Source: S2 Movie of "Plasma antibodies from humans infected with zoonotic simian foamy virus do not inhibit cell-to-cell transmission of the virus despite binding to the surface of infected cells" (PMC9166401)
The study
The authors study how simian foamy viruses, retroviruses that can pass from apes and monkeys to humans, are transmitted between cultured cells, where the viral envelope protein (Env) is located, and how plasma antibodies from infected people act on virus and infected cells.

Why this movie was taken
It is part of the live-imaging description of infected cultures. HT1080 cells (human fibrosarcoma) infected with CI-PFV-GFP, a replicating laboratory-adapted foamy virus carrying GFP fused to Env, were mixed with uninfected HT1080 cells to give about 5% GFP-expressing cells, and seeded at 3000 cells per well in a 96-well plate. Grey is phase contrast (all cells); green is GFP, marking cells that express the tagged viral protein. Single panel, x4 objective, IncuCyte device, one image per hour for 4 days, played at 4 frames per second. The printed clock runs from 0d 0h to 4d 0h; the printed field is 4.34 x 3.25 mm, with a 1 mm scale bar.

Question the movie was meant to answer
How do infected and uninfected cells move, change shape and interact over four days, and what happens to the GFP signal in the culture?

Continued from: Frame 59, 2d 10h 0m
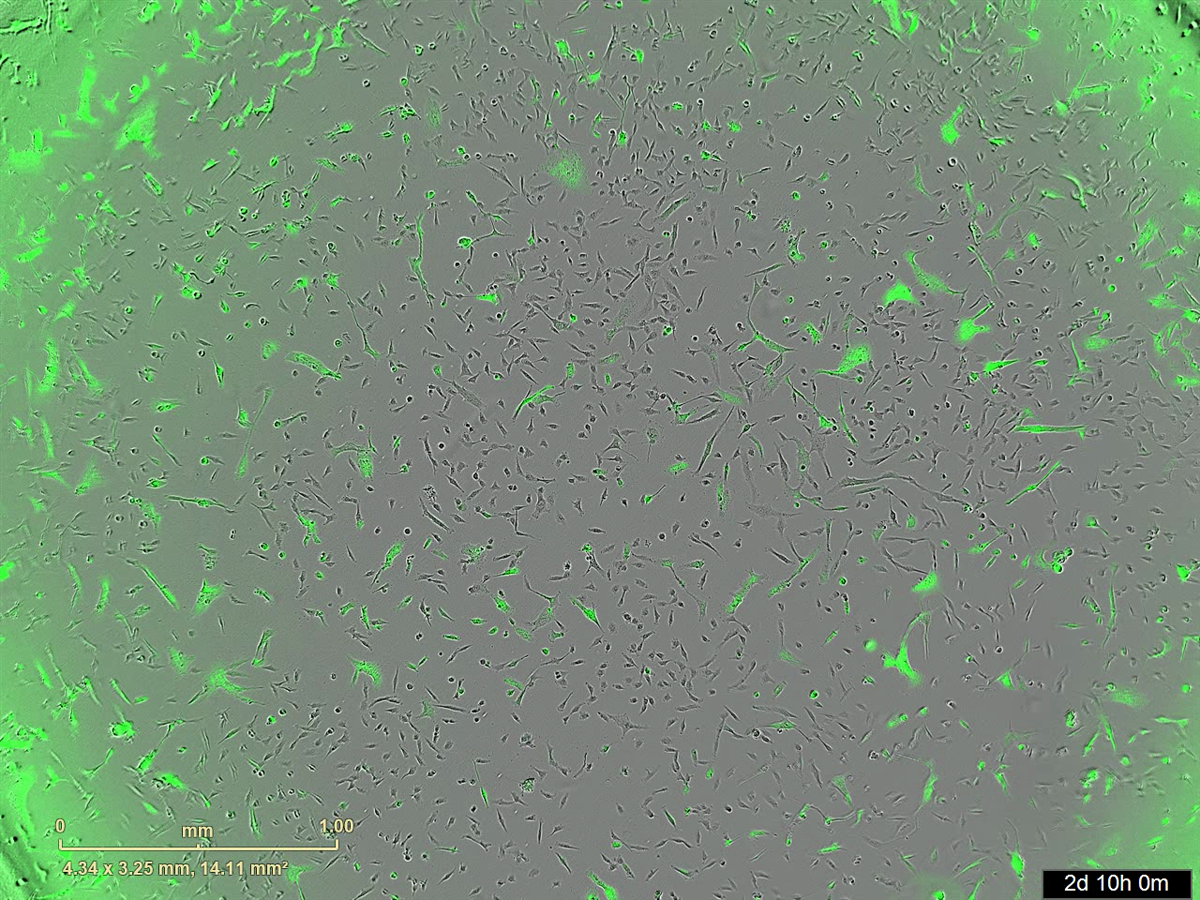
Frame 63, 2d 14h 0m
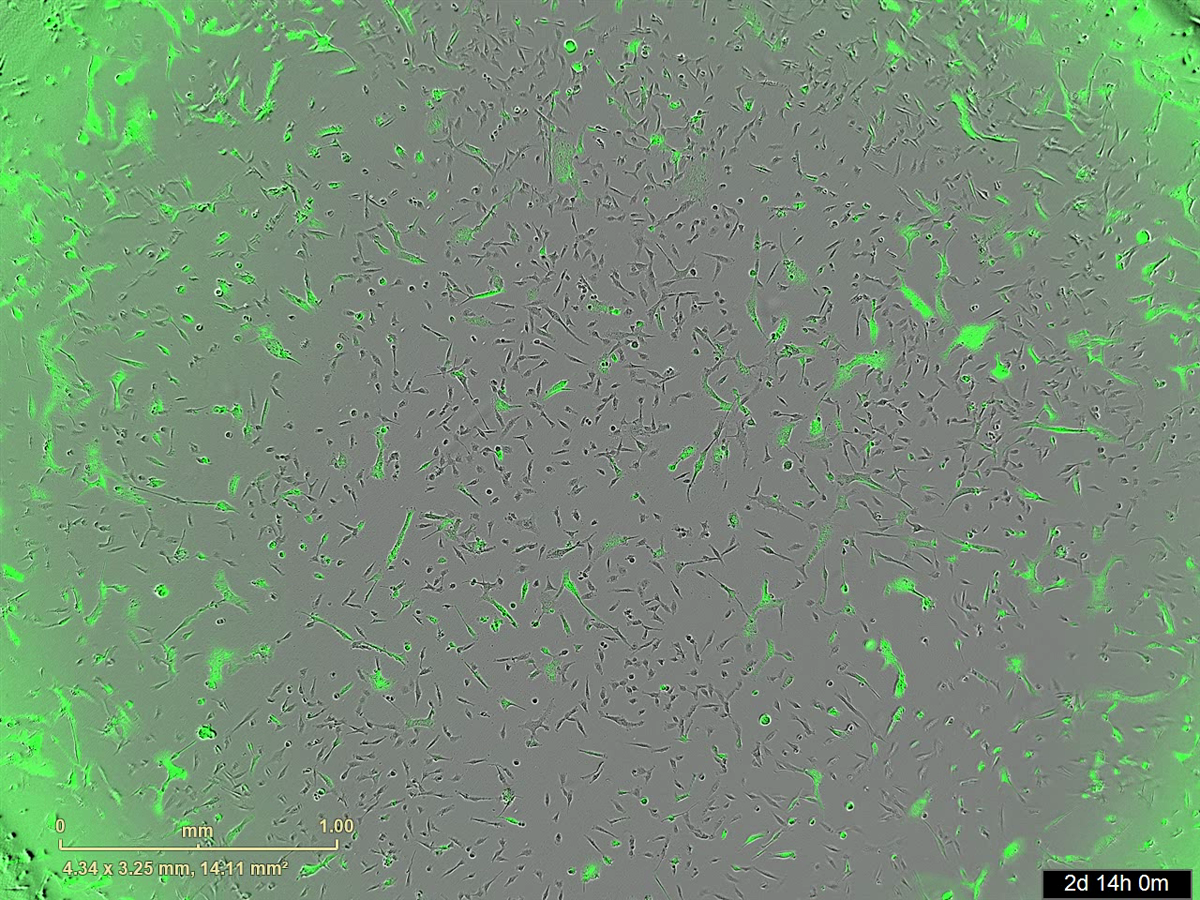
Env-positive giants keep shedding parts of themselves, which adds weight to the idea that pulling apart offsets fusion. Right of centre, a bright triangular body overlaps a fainter granular neighbour at 59 h, and the two are distinct again by 60–62 h. The bright body stays joined to a positive spindle by an arching arm at 60 h and a thin strand at 61 h; by 62 h the body is a rod about 150 µm long and the spindle stands apart. Opposing traction probably thinned and broke a cytoplasmic bridge, although separate cells losing contact is not excluded.

The two spindles left by the earlier tailed giant remain independent: one stays extended, while the other contracts from over 200 µm to roughly 65 µm at 61 h. Each therefore retains a working cytoskeleton; whether both have nuclei is unseen.

Env-GFP cells keep increasing, including several large rounded ones that could be in mitosis, detaching or dying. Most cells still lack visible Env.

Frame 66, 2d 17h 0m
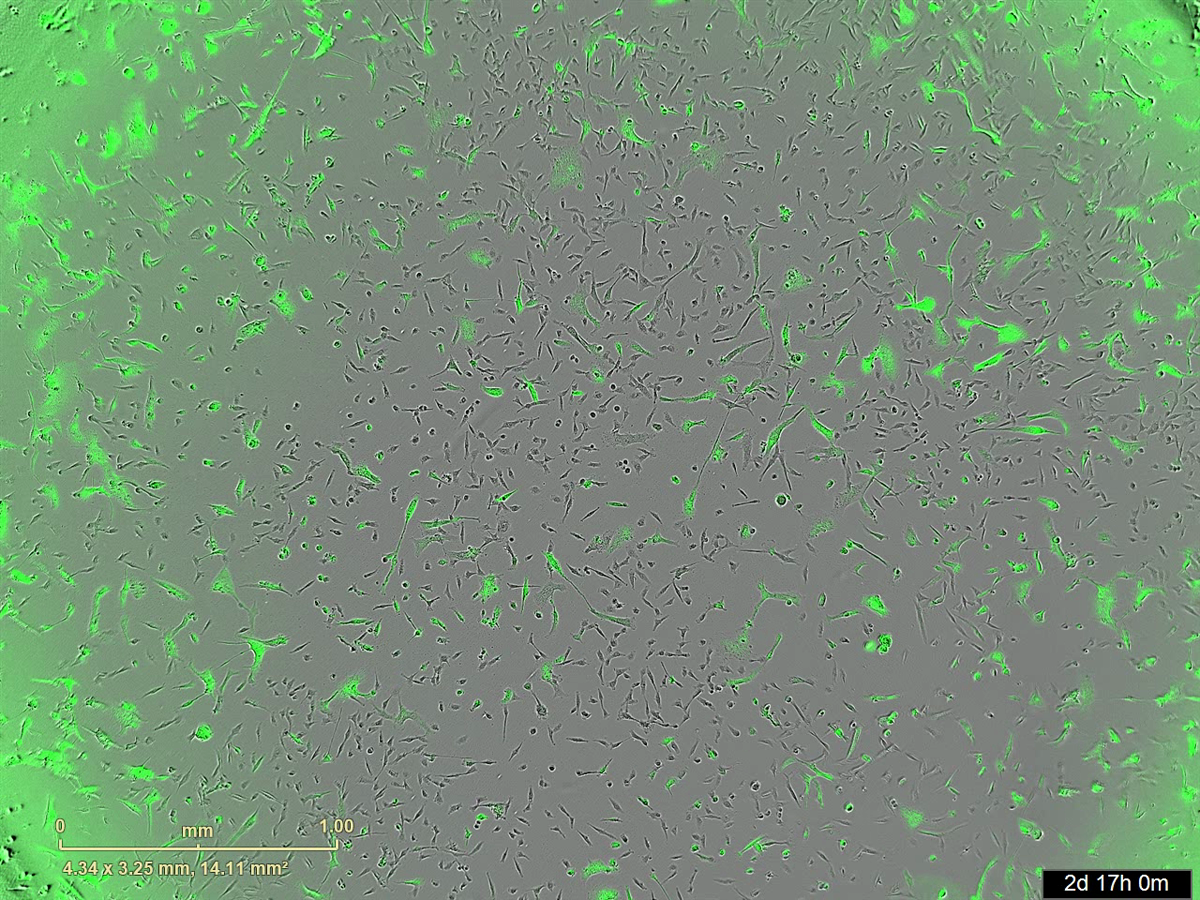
An Env-GFP giant may be failing beside the inert sphere. The lower of its two bright neighbours, elongated to about 200 µm at 62 h, contracts into a lumpy mass by 63 h and by 65 h is a compact cluster of round lobes roughly 60–70 µm across. Its cortex is probably contracting and blebbing as adhesions let go, which would fit early death, but other giants have rounded and respread, so its fate is open. Whether it fused with anything first is not resolved.

Traction breaks up another giant. Right of centre, a broad bright body below the rod of the last note stretches into an arc about 300 µm long by 63 h. At 64 h its trailing limb stands apart as a positive spindle where no positive cell was seen before, while the main body shortens; by 65 h that body again has most of its mass in a broad front with a thin trailing arm. A piece of infected cytoplasm was probably torn off, with or without a nucleus. The rod extends a long process upward at 63 h, bends against a neighbour at 64 h and shortens to a rounded head with a tail, without a visible merger.

The area carrying Env-GFP still grows by about a tenth in three hours.

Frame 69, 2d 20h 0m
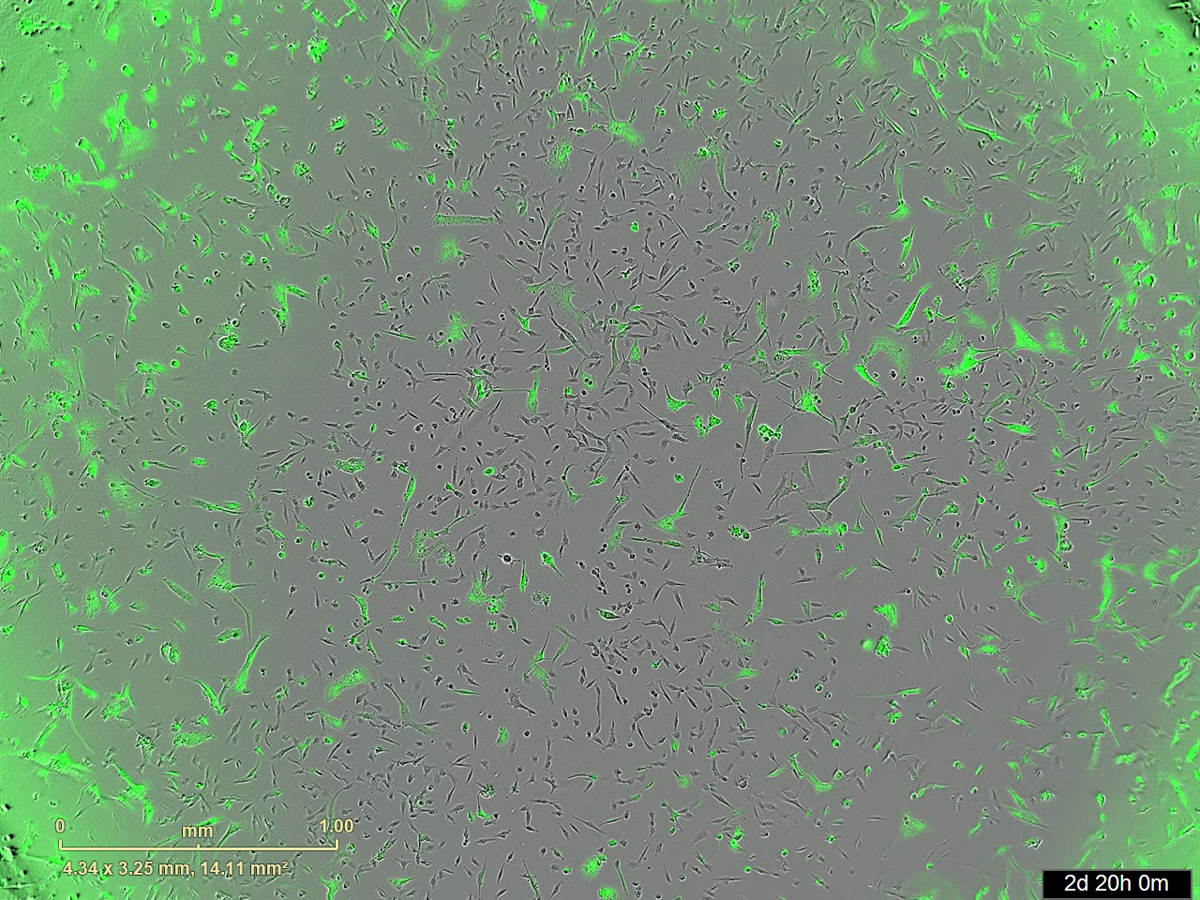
Some enlarged Env-GFP cells now round up and then become lobed. Right of the well's centre, a positive spindle about 200 µm long at 65 h shortens, becomes a smooth sphere roughly 50 µm wide by 67 h, and is a lobed cluster by 68 h. Near the centre, another positive cell rounds by 66 h and is irregular at 68 h. Apoptotic blebbing would fit, but so would mitosis with several spindle poles, which in multinucleated cells can yield several daughters, or simply respreading. If the lobes spread separately, division is favoured.

The lobed mass beside the inert sphere stays compact for all three hours, making death likelier there without proving it.

Other giants keep crawling. The broad giant right of centre loses more of itself: its trailing arm has come away by 66 h as separate positive material and does not rejoin. The giant meets a positive spindle around 67 h, but they are distinct again at 68 h, another contact without lasting fusion. Env-GFP continues to spread, its area up by roughly another tenth since 65 h.

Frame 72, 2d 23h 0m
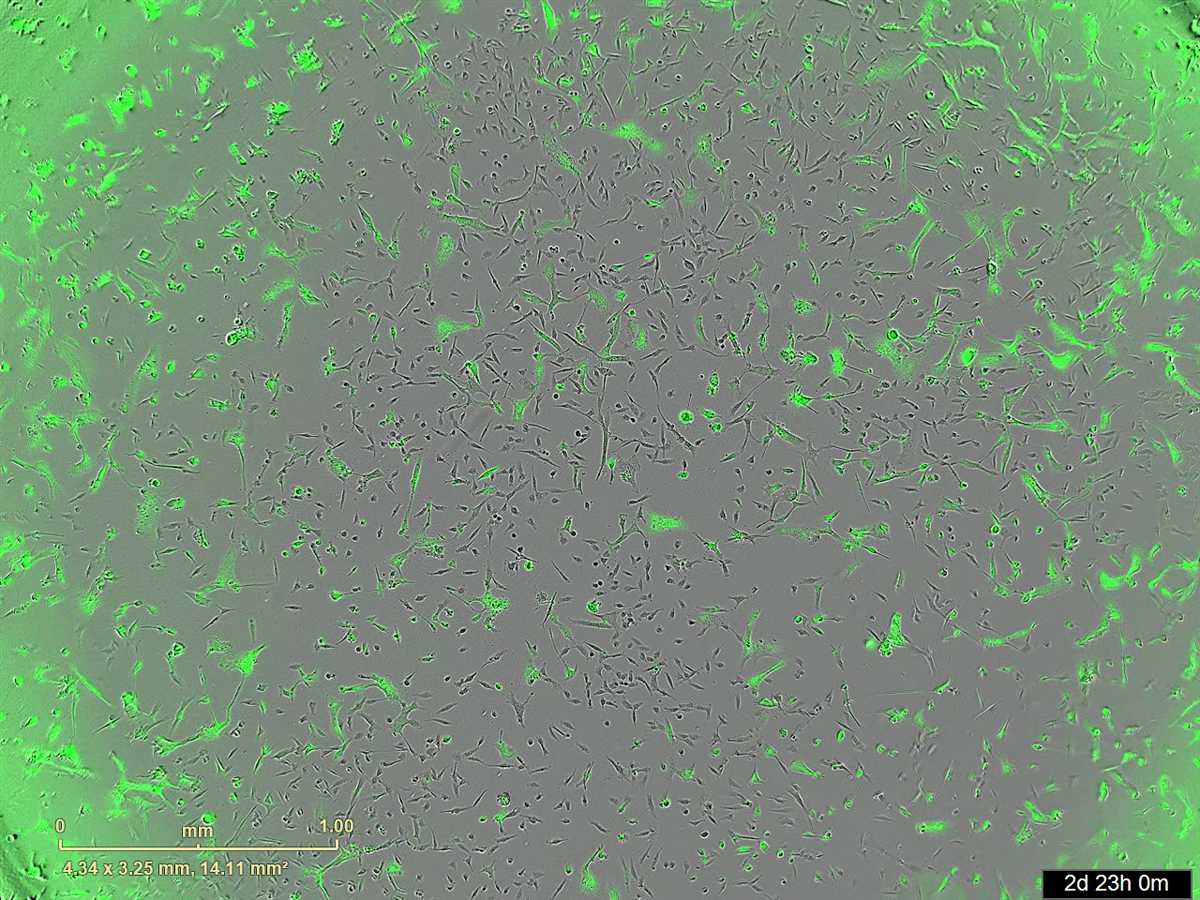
Several enlarged Env-GFP cells enter or leave a rounding phase. Right of the well's centre, the lobed cluster seen at 68 h puts out processes by 69 h, and at 70–71 h a flat positive body about 140 µm long lies there with a few small lobed cells beside it. It may have respread largely as one, or divided unequally; the lobes cannot be followed one by one. Near the centre, the other rounded cell plainly recovers: by 69–70 h a straight positive body nearly 200 µm long stands in its place, so that rounding was not death.

Farther right, a bright spindle nearly 200 µm long shortens into a sphere about 50 µm wide by 70 h and stays round. Nearby, several bright giants line up as an apparently continuous chain at 70 h, yet by 71 h they are separate, one now a rounded body about 60 µm wide. Mitosis or loss of adhesion could explain both.

Beside the inert sphere, the upper body extends down onto the compact lobed mass; overlap and fusion cannot be distinguished. Env-GFP still gains area, but more slowly than before.

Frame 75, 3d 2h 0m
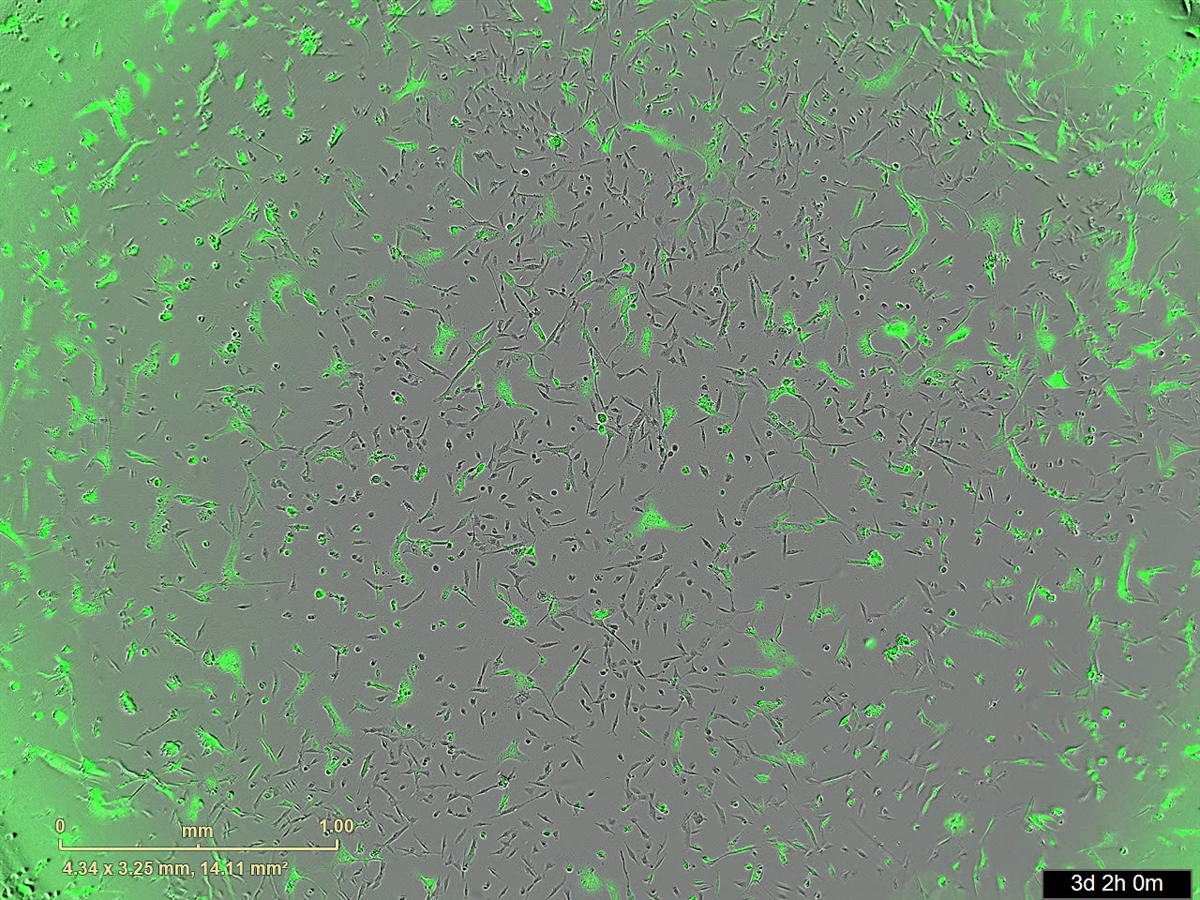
Rounding proves reversible in some Env-GFP giants. Right of the well's centre, both rounded bodies from the last note flatten again without visibly dividing: one is irregular by 72 h and a broad body about 100 µm wide by 74 h, while the other re-extends into a spindle within an hour. They evidently rebuilt adhesions, so death is unlikely for these two. A transient loss of grip would explain this, as would a mitosis that ended without cytokinesis, which would enlarge or multiply nuclei without fusion; nuclei are not resolved.

Beside the inert sphere, the upper body and lobed mass share one granular oval roughly 130 µm long at 73 h, but by 74 h it is pulling into two lobed clumps. A brief overlap of two failing cells explains this at least as well as a merger, and neither has flattened.

Elsewhere, giants stretch into arcs 300–400 µm long, indicating strong traction, although touching cells can look like one arc. Env-GFP still gains area slowly, while the number of cells has hardly changed since 68 h, so the culture as a whole has nearly stopped growing.

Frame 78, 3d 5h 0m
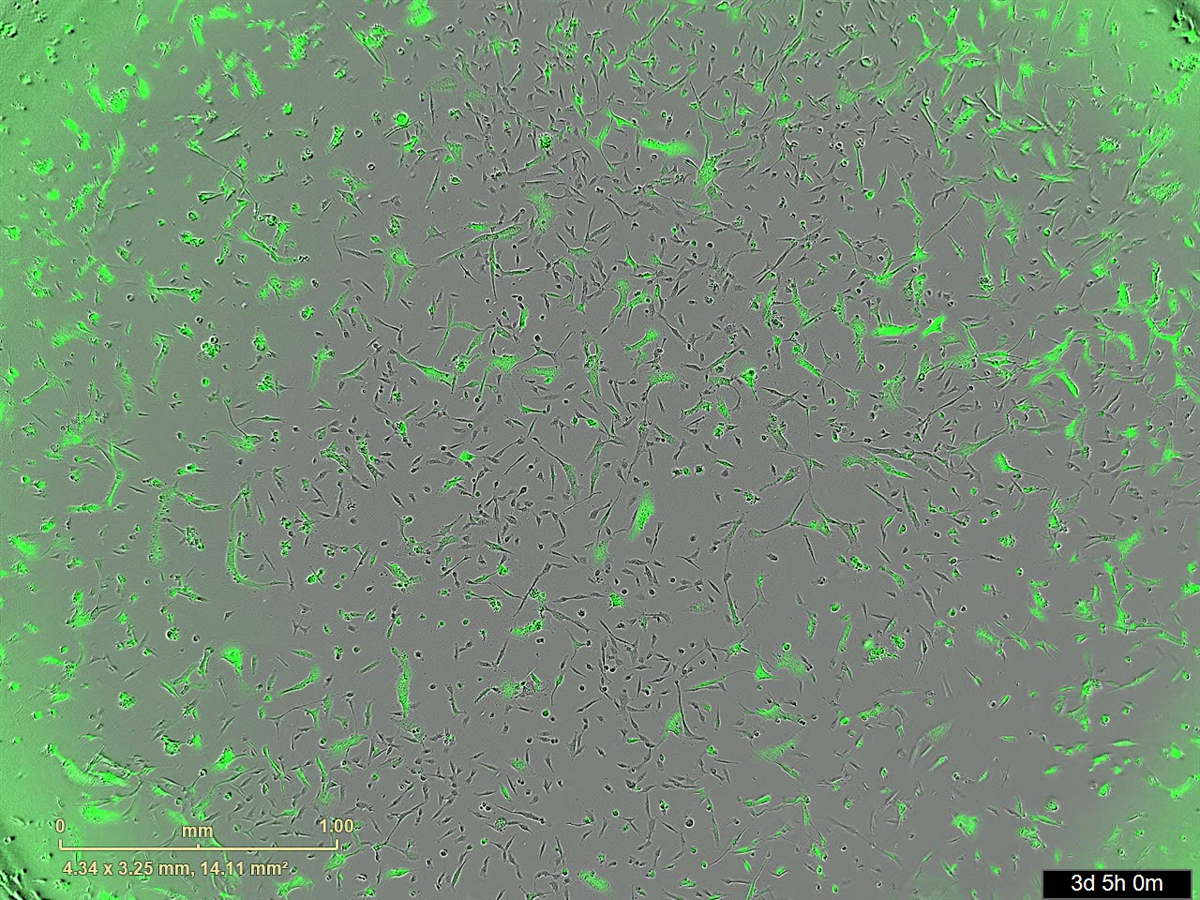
Beside the inert sphere, two Env-GFP giants now look like dying cells rather than one fused cell. The mass that seemed single at 73 h is by 75–76 h two separate granular clumps of round lobes, the smaller about 50 µm across, and neither flattens by 77 h. Their suspected merger is therefore not supported; blebbing death is the likelier reading, although no death marker is present.

Right of the well's centre, the large arc over 400 µm long at 74 h kinks by 75 h and parts by 76–77 h into two shorter bodies with thin arms. Its two bright parts were distinct around 70 h, so this is probably touching cells separating again rather than one cell dividing. One arm reaches a broad arched neighbour for at least two hours; it could be a cytoplasmic bridge or only contact.

The two giants that recently rounded remain spread and undivided, one now a rod about 150 µm long, further weakening the case for death in them. They lie close together without merging. Farther right, several positive cells draw into a branched, seemingly continuous mass by 77 h; similar chains have come apart before. Env-GFP edges up by only a few percent, and its spread is close to levelling off.

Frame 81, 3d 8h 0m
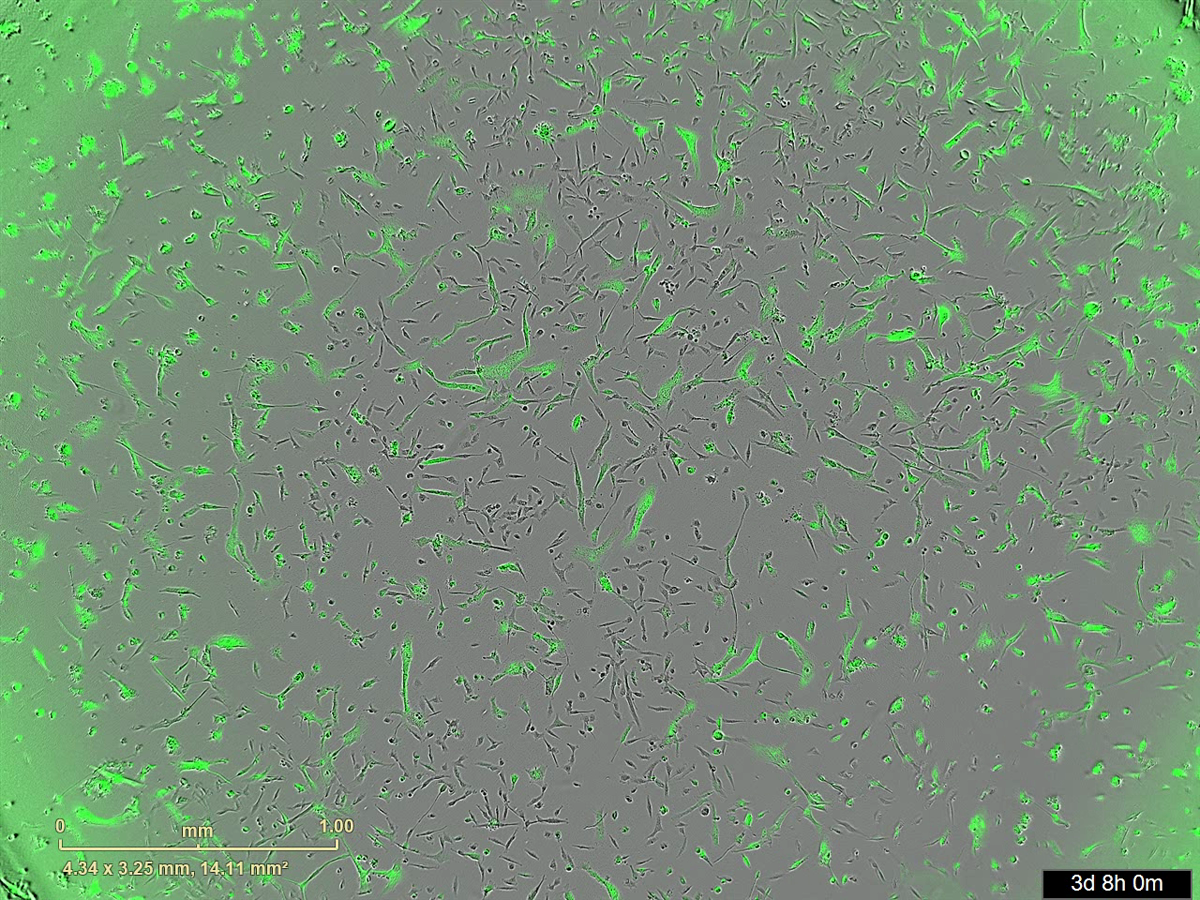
The right-hand branched Env-GFP mass proves temporary, again showing that apparent continuity between giants need not mean lasting fusion. At 78 h it pulls into a star with long arms. By 79 h a compact bright body about 80 µm wide stands there, and it respreads by 80 h to roughly 150 µm. Its arms probably detached or retracted, though which neighbours shared cytoplasm with it is unresolved. Just above, a positive cell has become a sphere about 60 µm wide by 79 h and is still round an hour later; mitosis, loss of grip and early death all remain possible.

The two giants that recovered from rounding still do not merge. One remains a rod, while the other rounds up again with a trailing process by 80 h, so its hold on the substrate may be unstable. Left of centre, several positive bodies converge into a broad granular sheet almost 300 µm long, which could be fusion or overlap. Env-GFP shows no clear further spread.

